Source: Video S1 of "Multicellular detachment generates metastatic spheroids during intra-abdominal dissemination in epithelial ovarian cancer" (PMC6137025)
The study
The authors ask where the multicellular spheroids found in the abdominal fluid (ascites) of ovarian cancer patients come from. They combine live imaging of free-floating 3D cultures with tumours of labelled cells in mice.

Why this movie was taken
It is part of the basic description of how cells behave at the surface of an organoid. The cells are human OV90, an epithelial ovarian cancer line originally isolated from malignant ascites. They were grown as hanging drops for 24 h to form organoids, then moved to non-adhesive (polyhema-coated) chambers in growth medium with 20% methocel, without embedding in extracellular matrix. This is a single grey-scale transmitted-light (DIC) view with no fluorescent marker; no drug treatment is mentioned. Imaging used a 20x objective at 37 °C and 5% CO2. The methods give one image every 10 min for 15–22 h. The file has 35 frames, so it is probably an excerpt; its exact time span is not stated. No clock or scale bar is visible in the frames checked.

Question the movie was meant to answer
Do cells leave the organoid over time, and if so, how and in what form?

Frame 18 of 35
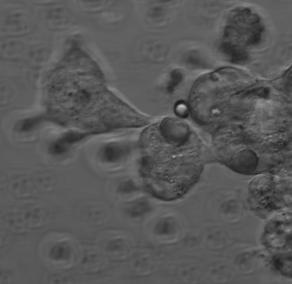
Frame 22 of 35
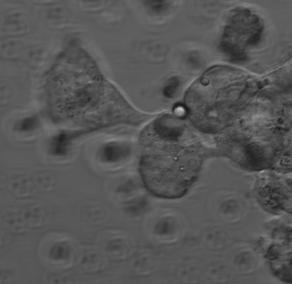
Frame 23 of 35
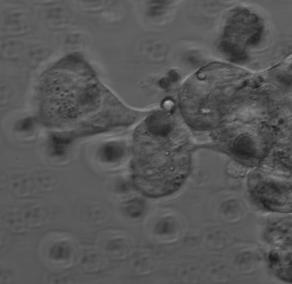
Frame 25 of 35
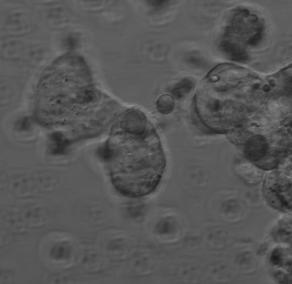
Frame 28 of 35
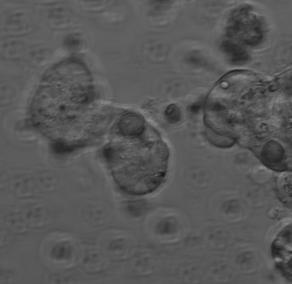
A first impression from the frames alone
The outer cell re-extends to a fixed distant point just before the neck breaks, as if the cluster pulls itself off. Seen: in frame 23 the upper corner of the outer unit is withdrawn. In frame 24 it reaches back to the same upper tip as before, while the neck becomes a long thin strand. In frame 25 the strand is gone, the neighbour has sprung toward the outer unit and the mass has moved the other way, about half as far. Known: a loaded link recoils on both sides when it breaks. Inference: the final load came partly from active pulling by the leading cell on its far tips, so release would be a tug-of-war and not only passive loss of adhesion. This goes beyond the background, which only asks whether and in what form cells leave. It is a single event.

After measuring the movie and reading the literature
Outer cell's anchored feet and a snapping neck
In one filmed event, a small clump of ovarian cancer cells and its parent mass sprang apart when the last bridge between them broke, so the bridge was under tension; the outermost cell seemed to be gripping fixed spots at the time, but whether its pull broke the bridge was not tested.

Ovarian cancer cells were filmed leaving an organoid over a floor meant to be non-adhesive. The first reader saw the outer cell withdraw a corner, reach back to the same point, and then the neck break with recoil. It is one event, and no movie here tests its cause: there is no force reporter, no cutting and no inhibitor.

The sequence is real. The upper tip is withdrawn at frame 23 and back on its spot at 24 (body apex row 36, 53, 39). By eye, the neck is broad at 22, a strand at 23 and 24, and gone at 25. In that last interval the neighbour moves 19.9 px outward, against an earlier step SD of 2.1 px, while two places in the mass move 8.6 and 12.4 px inward. Some template matches are weak, but the edges agree. Movement on both sides means the neck carried tension. At 10 min per frame the recoil speed is unknown, and the mass keeps retreating, so organoid movement may have contributed.

Whether the re-extension supplied the final pull stays open. For it: neighbour and mass separate by about 5 px in 23-24, but hardly in 22-23, when both move outward together. Against it: the neighbour's larger outward step before the break, and most of the visible thinning, come in 22-23 with the tip withdrawn. The tip had also withdrawn and returned at frames 8-10 with no break, so 1 of 2 returns preceded a break. The other far tips stayed in place at 23.

The floor carries ring-like specks that drift with the sample. The upper tip sits 4.1 px from one seen beforehand. The left tip sits 3.6 px from one seen only afterwards, which could be its own residue. Chance proximity is 7-12% per tip, in a post hoc test. Floor anchorage is therefore plausible, not shown.

Among the other five movies, S2 shows a single cell spreading with a straight trailing strand before release. S4 shows a round cluster leaving with no far tips, so 1 of 2 OV90 cluster movies fits. No other movie repeats the tip's return before a break.

The paper shows this event in Fig. 1c, mirrored, and marks the stalk. In the text I read it does not discuss tension or floor contact and calls the model free-floating. Pulling until a tether snaps is established in germ cells, and ovarian spheroids disaggregate on a stiff adhesive substrate. What remains is a new case of a known kind and a caution about the assay.

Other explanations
These can overlap and do not sum to 100%.
1. The organoid pulls away while the cluster is passively anchored. For: the mass moved inward in 23-24 and 24-25 and kept going to 18-30 px by frame 30, more than a quick recoil. Against: it moved outward with the neighbour in 22-23. About 30% as main load.
2. Passive loss of adhesion without tension. For: S4 separates with no far tips. Against: a 20 px step, about 9 times the earlier SD, opposite to the mass. About 7%.
3. The neighbour contracts or has its own floor contacts. For: its width was 61, 62, 61, 55 px in 22-25, so it shortened by 6 px at the break, and dark blobs lie near and under it. Against: both edges moved outward 18 and 24 px, so most of the step is movement as a body. About 25% as contributor.
4. Focus or local tilt imitates the tip's withdrawal. Against: steady specks and background. Local tilt is not excluded, since tips lie out of the focal plane. About 10%.
5. Tips overlap specks by chance, or specks are the cell's own residue. For: post hoc, 2 testable tips, only 1 with a speck seen beforehand; the upper speck changed to bright after the tip let go, so contact alters these marks. About 30%.

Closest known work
Nearest opened: PMC7479147 (passages): Drosophila germ cells leave a cluster by myosin-dependent pulling on cell-cell contacts until a tether is tugged off or snaps; transient pulling is not enough. Same principle with far better evidence; differs in organism and in single cells leaving.
PMC6137025 (source, opened): same event; reports the stalk, not tension or anchorage.
PMC5940803 (opened, passages): SKOV3 ovarian spheroids disaggregate on stiff and not soft fibronectin gels; traction needs myosin and ROCK. Differs in deliberate adhesive coating.
PMC11078555 (opened, passages): traction on collagen against tissue surface tension in breast cancer spheroid escape.
PMC9977464 (opened, passages): in vitro model of collective detachment in ovarian cancer; no pulling measured in the passages read.
PMC12410839 and PMC6414652: search abstracts only (ruptures from an invading strand; matrix recoil after adhesion failure).
Left as new: one OV90 cluster in a nominally non-adhesive assay recoiling from its parent mass while its outer cell holds fixed places.

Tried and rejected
Drift or splice as the cause: rejected. Camera dirt for the specks: rejected, they move with debris. Re-extension as unique to the break: rejected, it also occurs at frames 8-10. My own first reading, that the 22-23 movement shows the final pull came before re-extension: withdrawn, because neighbour and mass moved together then and separated more in 23-24. Both tips on pre-existing specks: withdrawn, only the upper one was seen beforehand. Generality: not found, S4 has no far tips. Tracking the inclusion before frame 16: unreliable (correlation 0.45), not used.

